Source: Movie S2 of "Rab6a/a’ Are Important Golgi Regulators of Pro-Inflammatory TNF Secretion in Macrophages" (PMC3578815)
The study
The authors work with RAW 264.7 mouse macrophages, which make and secrete the cytokine TNF when activated by lipopolysaccharide (LPS). They ask what Rab6, a small GTPase associated with the Golgi complex, does in Golgi organisation and in TNF transport, using tagged proteins, inactive mutants and depletion.

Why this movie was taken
It is the single-label recording of Rab6, a companion to a recording of the golgin p230 alone and to two-label recordings. Cells transiently express Rab6a–GFP, which labels Golgi membranes, with more diffuse signal in the cytoplasm. The caption mentions no LPS. One panel, grey scale, apparently with inverted contrast (darker means more Rab6a–GFP). Live widefield deconvolution microscopy (DeltaVision, 60× oil objective, 37°C). The caption gives 5 min at 0.5 s intervals, but the file has 200 frames, so the real time per frame is uncertain. No clock or scale bar is visible in the frames checked.

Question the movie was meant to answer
Where is Rab6a–GFP in living macrophages, and how do the labelled membranes behave over time?

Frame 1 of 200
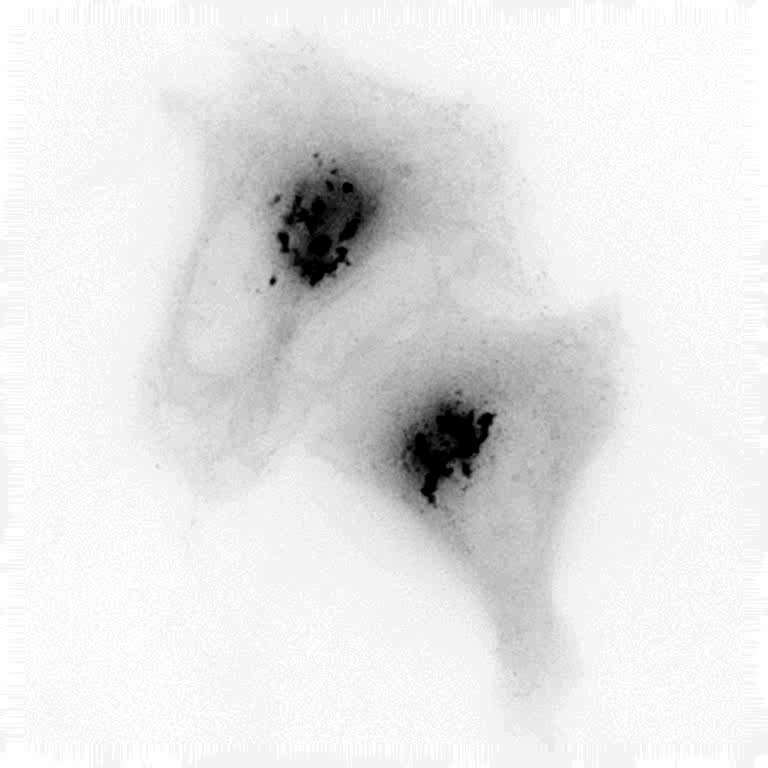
Rab6a works as a membrane switch on the Golgi of these macrophages. From work in many cell types, GTP-bound Rab6 sits on Golgi and trans-Golgi membranes, where it recruits golgins, tethers and motor adaptors that help form carriers and move them along microtubules. After GTP hydrolysis, GDI can extract it into the cytosol, ready for another round. In LPS-activated macrophages, newly made TNF passes through the Golgi on its way to the surface, so Rab6 could influence both Golgi architecture and cytokine export. This recording follows only Rab6a–GFP, with no LPS mentioned, so it can show how the Rab6 membranes behave but not cargo delivery.

At the start, what look like two neighbouring cells each hold most of their Rab6a–GFP on one Golgi complex, beside pale ovals that are probably nuclei. The lower cell's Golgi is a compact, lobed mass with short projections; the upper cell's is looser, with separate lumps around a less labelled interior and several detached spots nearby. Those spots may be carriers or Golgi fragments; one frame cannot tell. Fainter signal fills the cytoplasm, consistent with a soluble pool, perhaps enlarged by overexpression, plus out-of-focus light. Tiny puncta there could be transport carriers, which only movement can test.

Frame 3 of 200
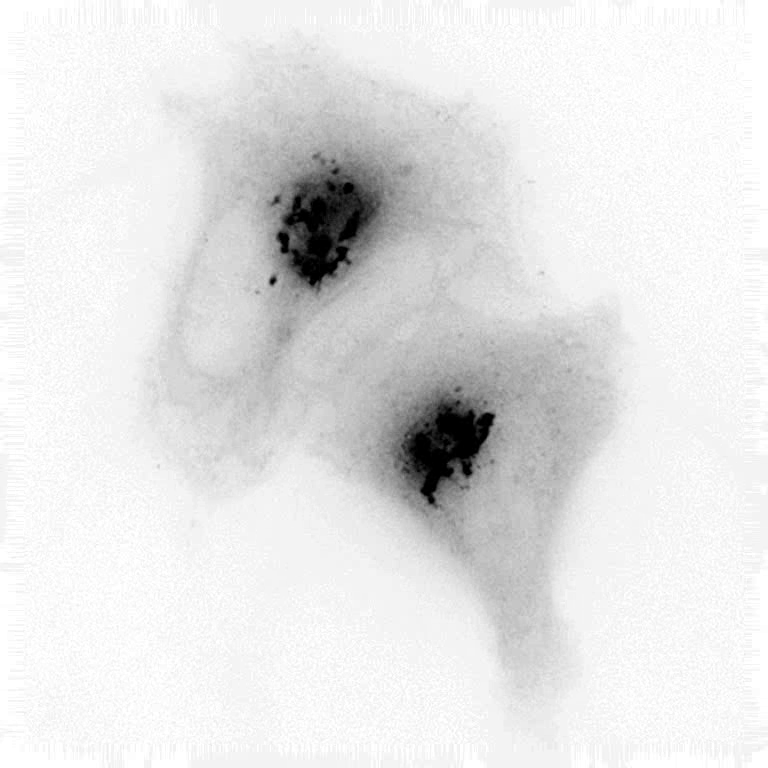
The two Golgi complexes hold their shape over this very short interval (about 1 to 3 s, depending on the true frame rate). The lower cell keeps its lobes and projections, and the upper cell keeps its separate lumps. A stable outline doesn't mean that Rab6a itself is static: molecules could be cycling between membrane and cytosol at balanced rates, which steady fluorescence cannot reveal.

The larger detached spots in the upper cell, including the one below its Golgi, stay essentially in place. Rab6 carriers in other cells can travel a micrometre or more in such a time, so these spots are more likely Golgi fragments, or carriers that are paused or tethered, than vesicles in steady transit. The finest puncta around the lower Golgi and toward the cell edges do differ between frames, as moving carriers would, but they are too faint and too close to the noise to match one to one, so no budding or directed transport is established yet.

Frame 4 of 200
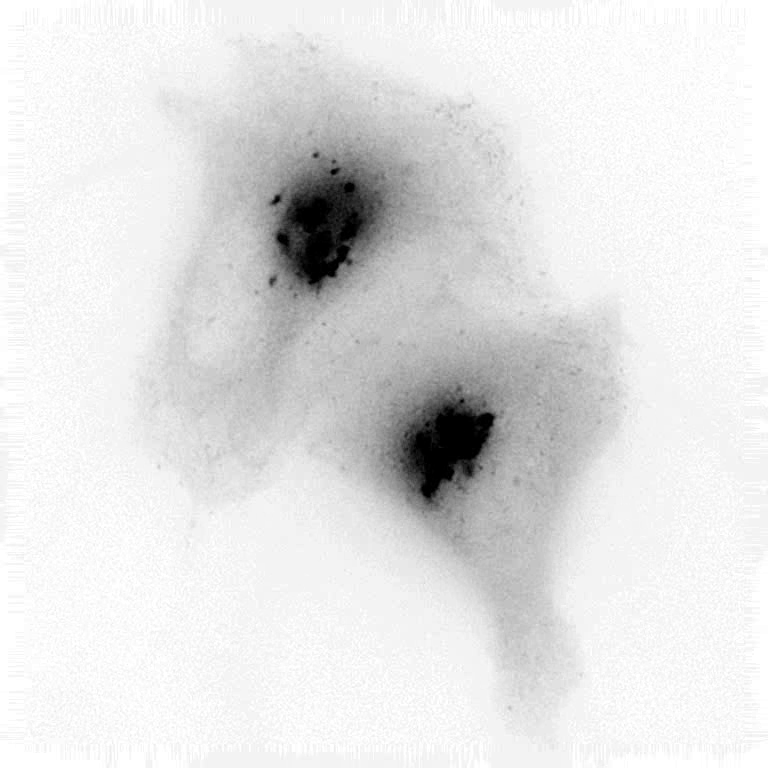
The Golgi complexes probably did not remodel here; the focal plane seems to have moved. In both cells at once the Rab6a membranes lose their fine gaps and projections, while the pale nuclei become less distinct and small puncta sharpen along the cell margins, especially the upper cell's edge facing away from its Golgi. Membrane fusion or a burst of carrier release would be unlikely to strike two cells together within a second or so, whereas a plane nearer the coverslip, where the thin cell margins lie, would explain all three changes.

The new plane therefore adds spatial information: Rab6a is also on small structures far from the Golgi, probably post-Golgi carriers near the ventral surface, although their movement and fate remain unknown. Several larger detached spots around the upper Golgi keep their places, supporting fragments or tethered carriers. Some differences in fine puncta that I noted earlier could likewise reflect focus rather than movement.

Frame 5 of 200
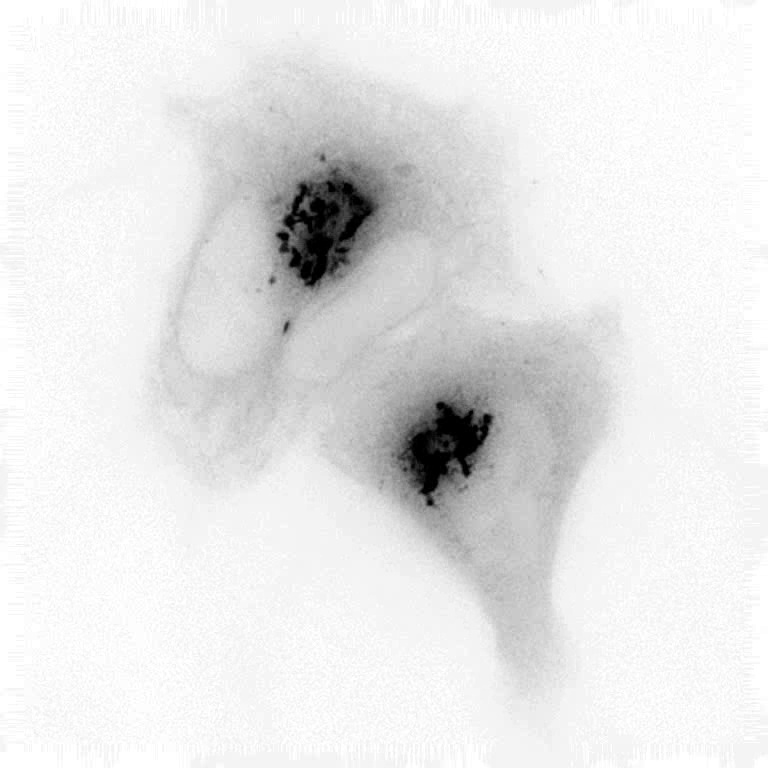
The Golgi ribbons probably kept their architecture, and a focal plane deeper in the cells now shows it better. In both cells at once the nuclei become distinct, the puncta at the thin margins vanish, and the Golgi masses resolve into finer parts. This supports the focus explanation from the last note; fragmentation within a second or so is unlikely.

The upper cell's Rab6a lies on many short, closely packed elements, many around a paler interior, probably stacks and trans-Golgi membranes cut in cross-section. This Golgi sits between two pale ovals, so the cell may be binucleate, although overlapping cells are possible. The lower Golgi surrounds a small gap; in many cells dynein gathers Golgi membranes around the centrosome, but no centrosome marker is present here.

An elongated Rab6a structure now appears between the two nuclei. Its shape suits a tubular carrier, but it may simply have come into focus. Several spots beside the upper Golgi disappear, so their persistence between earlier frames is weak evidence for tethering.

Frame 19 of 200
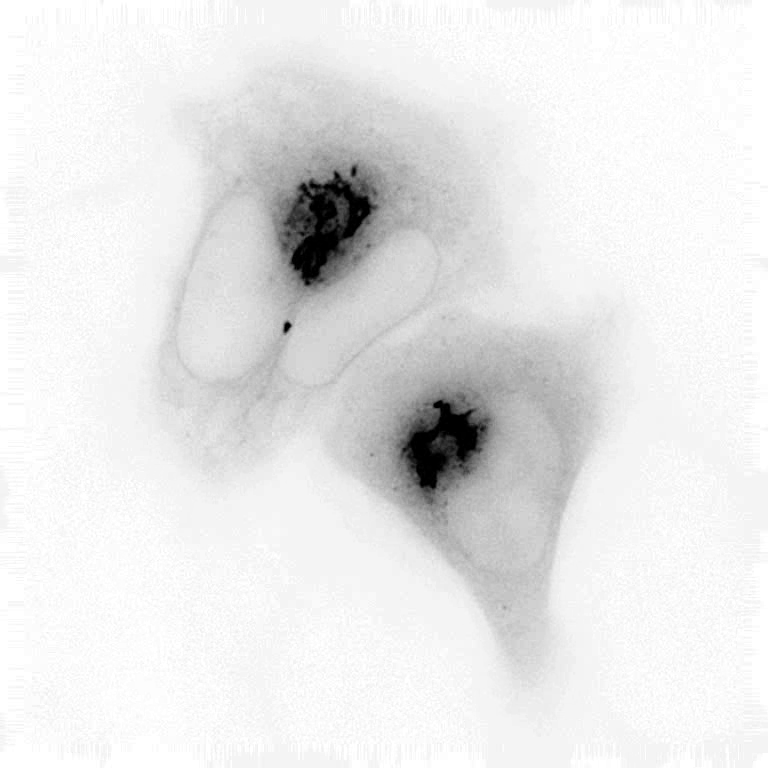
The Golgi complexes stay in place beside the nuclei for roughly 7 to 21 s, with only modest rearrangement of their Rab6a elements. Most of the apparent simplification comes late and in both cells together. The upper Golgi's side elements and the lower Golgi's projections drop out just as all three nuclei sharpen, so the focal plane has probably moved deeper again. Slower local remodelling of the ribbons could be hidden beneath this.

The Rab6a structure between the upper cell's nuclei remains at the same spot throughout, growing denser and less elongated. This weakens my suggestion of a tubular carrier in transit: a detached Golgi element, or a stalled or tethered carrier, fits better, and its change in shape may partly reflect focus.

Faint rims now outline the nuclei. Rab6 supports Golgi-to-ER recycling in other cells, so some Rab6a–GFP might lie on the nuclear envelope, but thin cytoplasm against the nucleus could look the same.

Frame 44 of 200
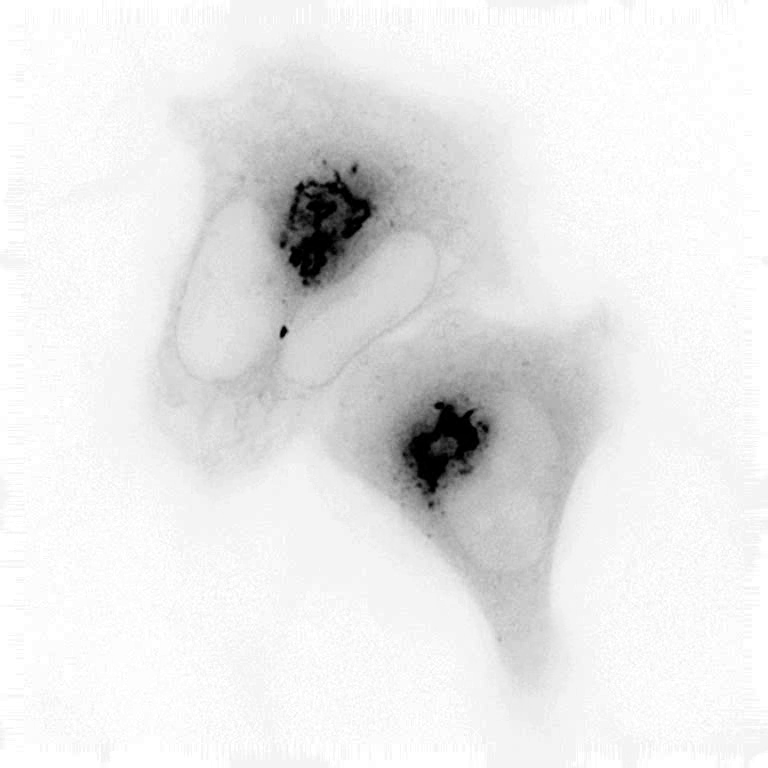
The lower macrophage draws out what is probably a forming Rab6a carrier from its Golgi near the end of this interval (about 12 to 38 s), while both Golgi complexes keep their positions and overall architecture. A small bud at the lower tip of the ribbon, beside the nucleus, stretches within about four frames into a short tubule with a dense end pointing toward the cell's tail. The neck then breaks up, leaving a dot where the tip was and a fragment nearer the Golgi. Motor pulling followed by fission would do this, although a neck slipping out of focus could mimic the break, and the dot has not yet travelled on.

The nuclear outlines stay fairly sharp, so focus is steadier than before, although they soften slightly by the end. Small Rab6a-positive spots also accumulate gradually around both Golgi complexes, along the lower Golgi's underside and nuclear side, and beside the upper Golgi where it faces the left-hand nucleus. These are probably carriers or tubules seen in cross-section.

The element between the upper cell's nuclei only shifts slightly back and forth and tilts, which fits a tethered Golgi fragment or a stalled carrier. The lower Golgi's central gap also persists, suggesting a lasting feature of its organisation.

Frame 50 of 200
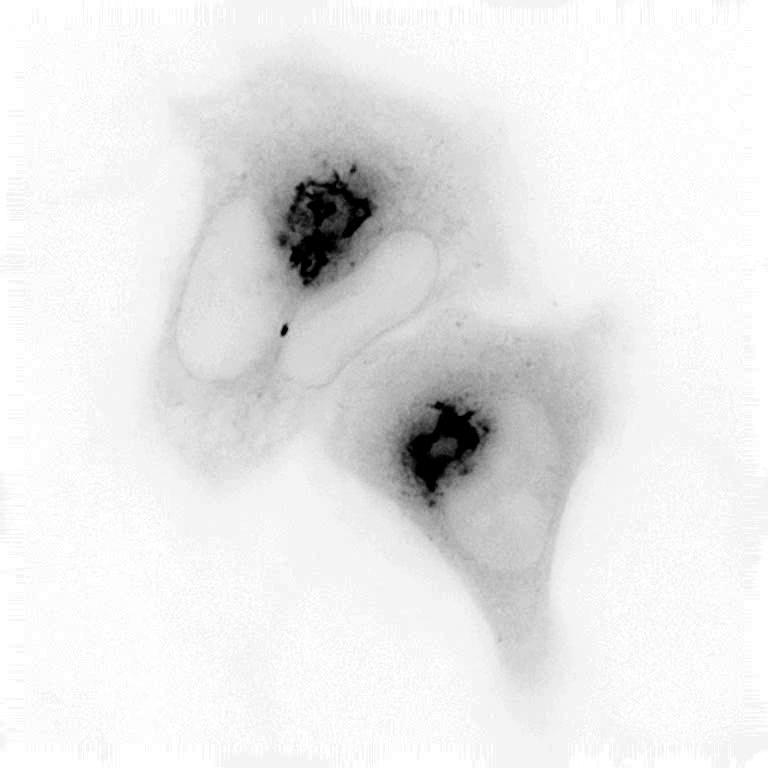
The Golgi complexes keep their place and basic architecture over these roughly 3 to 9 s, while Rab6a membranes at their edges change on a finer scale. The lower Golgi's top projection goes from a rounded knob to a thinner, more angular process, as would happen if a short tubule were pulled out or reoriented, probably by microtubule motors. It stays attached, so no carrier is seen to form. The upper Golgi keeps its rim and inner elements, with a paler space opening more clearly between them.

The discrete spots along the lower Golgi's underside blur into a haze, and a spot beside the left nucleus fades, while a few faint puncta appear in the lower cell's outer cytoplasm. Carriers leaving the rim could produce this, but none can be traced outward and a slight focal shift fits as well. The spot accumulation I described earlier is therefore weaker evidence for budding. The element between the upper nuclei stays put, further supporting confinement.

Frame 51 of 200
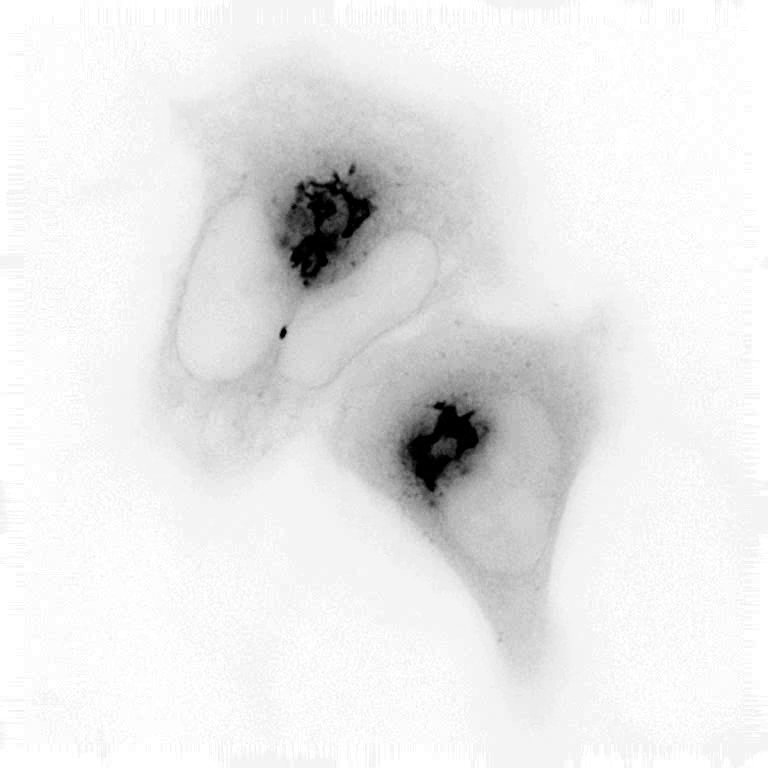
The Golgi complexes do not visibly reorganise in this single step (about 0.5 to 1.5 s). The lower Golgi keeps its central gap and its angular top projection, still attached, so the reshaping described in the last note was more than one-frame flicker.

The fine Rab6a structures are less steady. The elements along the upper Golgi's rim facing the left nucleus fade, as do the small spots beside the lower Golgi and faint puncta in the outer cytoplasm. Carrier departure or Rab6a release from membranes would be unlikely to empty so many sites at once, so a slight focal change is the likelier cause. One short element at the upper Golgi's outer edge stays distinct and looks somewhat longer, perhaps a tubule or carrier close to the rim, but it does not move off.

The element between the nuclei slips slightly farther from the Golgi along the narrow cytoplasmic gap. This is no larger than its earlier wobble, so it remains consistent with confinement rather than transport.

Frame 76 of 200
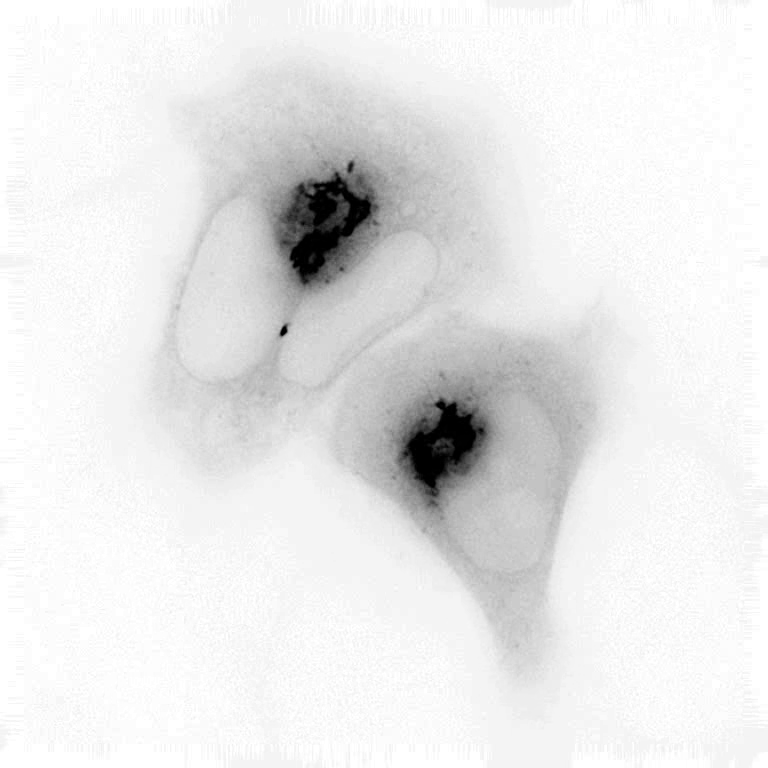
The lower macrophage moves a small Rab6a carrier outward through its outer cytoplasm during this interval (about 12 to 38 s), while both Golgi complexes hold their position and basic plan. In the first half, a faint punctum in the cytoplasm facing the upper cell advances almost straight, away from the Golgi, for six frames (3 to 9 s), covering about a fifth of the nucleus's length before it is lost. Such a persistent run suggests motor transport along a microtubule, but the punctum is first seen well outside the Golgi, so its origin is unknown.

The lower ribbon's membranes meanwhile rearrange locally. Its central gap gradually narrows and becomes mottled with Rab6a signal, and its pointed projection toward the nucleus gives way to a blunter, spotted edge. Retraction or fission of a tubule could do this, but no severed piece is seen to leave, and a slight focal change may contribute; the gap is less fixed than I suggested earlier.

The short element at the upper Golgi's outer edge and the one between the nuclei both stay put, favouring tethering or stalling over transit. The upper cell's cytoplasm also contains a small round area excluding Rab6a–GFP beside the Golgi, probably a vacuole such as a macropinosome or endosome, which are common in macrophages.

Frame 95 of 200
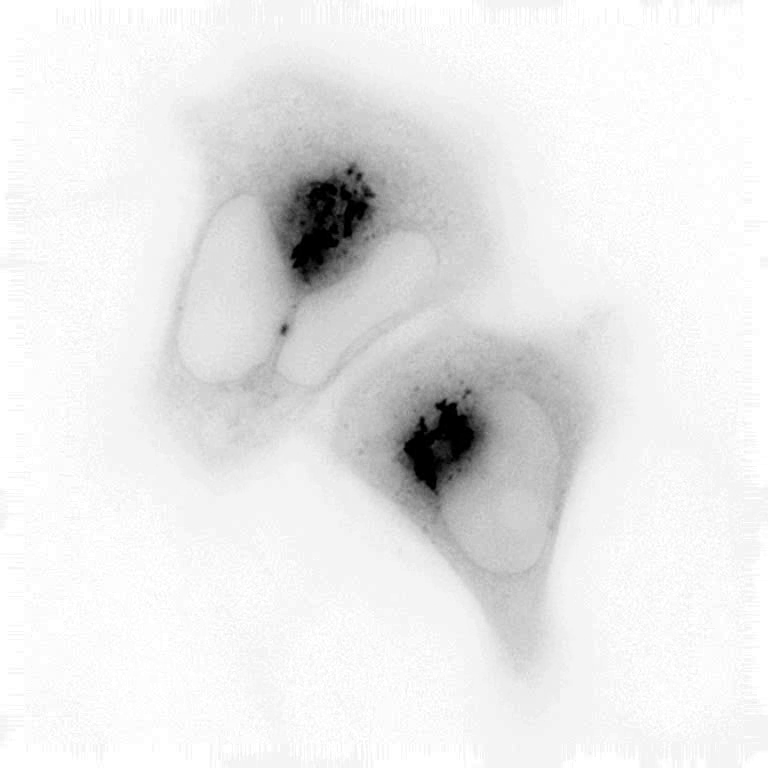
The lower cell's Golgi remains a perinuclear ribbon over roughly 10 to 29 s while Rab6a-positive puncta gather just beyond the side facing the upper cell. Several appear about a third of the way through. One near the nucleus then stays almost in place, while its neighbours differ from one moment to the next. That mixture suits carriers that pause or tether among others that move, so this side of the ribbon is probably a busy zone of local traffic, although budding and direction cannot be traced for these puncta. The ribbon's shoulder away from the nucleus develops a notch beside a narrow process, probably local membrane remodelling, and its central gap is still present, so it did not close.

In the upper cell, the Golgi rim breaks into smaller elements and the internuclear element fades where it sits. Fragmentation or loss of Rab6a could do this, but the nearby vacuole and cell margins also blur, so a focal shift probably contributes.

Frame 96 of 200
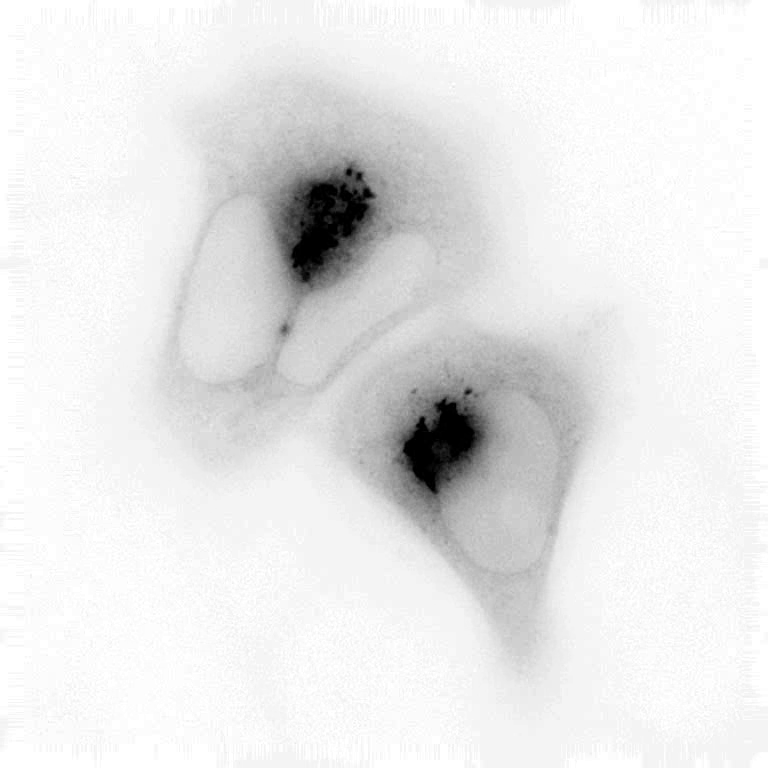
The Golgi ribbons keep their architecture over this single step (about 0.5 to 1.5 s), and the Rab6a puncta beside the lower one mostly hold their positions. The punctum near the nucleus stays put and becomes more distinct. Its counterpart farther from the nucleus, barely visible before, sharpens in nearly the same place, so it probably didn't just arrive. This supports paused or tethered carriers, although one step is too short to exclude slow movement.

A faint, thin streak now points outward from beyond these puncta. It could be a Rab6a tubule, like those that run along microtubules in other cells, but it is near the noise and has no visible link to the Golgi.

The element between the upper nuclei fades in place while the nuclear outlines and the small spots under the lower Golgi also soften. A focal shift therefore explains these losses better than release of Rab6a from membranes, and probably also the merging of elements in the upper Golgi.

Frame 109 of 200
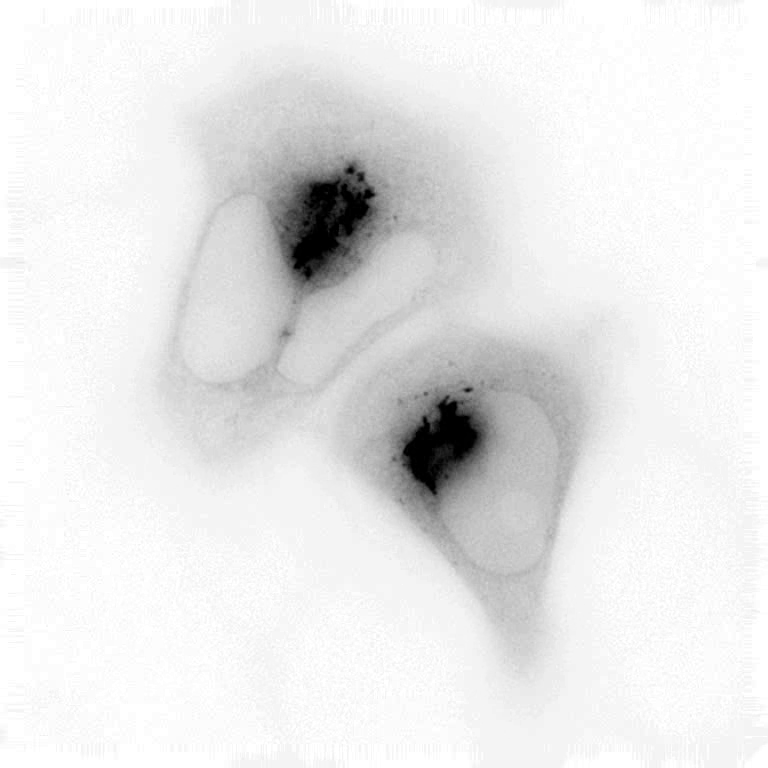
The lower macrophage keeps its Golgi ribbon beside the nucleus for roughly 6 to 20 s, while Rab6a-positive membranes just outside it become more numerous and elongated. The punctum near the nucleus holds its place but stretches from a dot into a short rod, and by the end several others form a broken row with it. This pattern would suit carriers or short tubules paused or tethered along a shared route, but no track is labelled. In the last third, a smaller punctum appears at the rod's outer end, stays beside it for a few frames, and begins to edge away from the Golgi. It may be a carrier leaving this site, although whether it split from the rod cannot be seen. The ribbon's upper edge also sharpens into finger-like processes that remain attached, perhaps tubules being drawn out.

In the upper cell, small spots become clearer around the Golgi's nuclear side, while the internuclear element gradually fades without travelling away. Its nuclei stay well outlined, so a large focal change is unlikely; a slight one, or partial loss of Rab6a membrane, could explain the fading. The faint streak in the last note is no longer distinct, so it is poor evidence for a tubule.

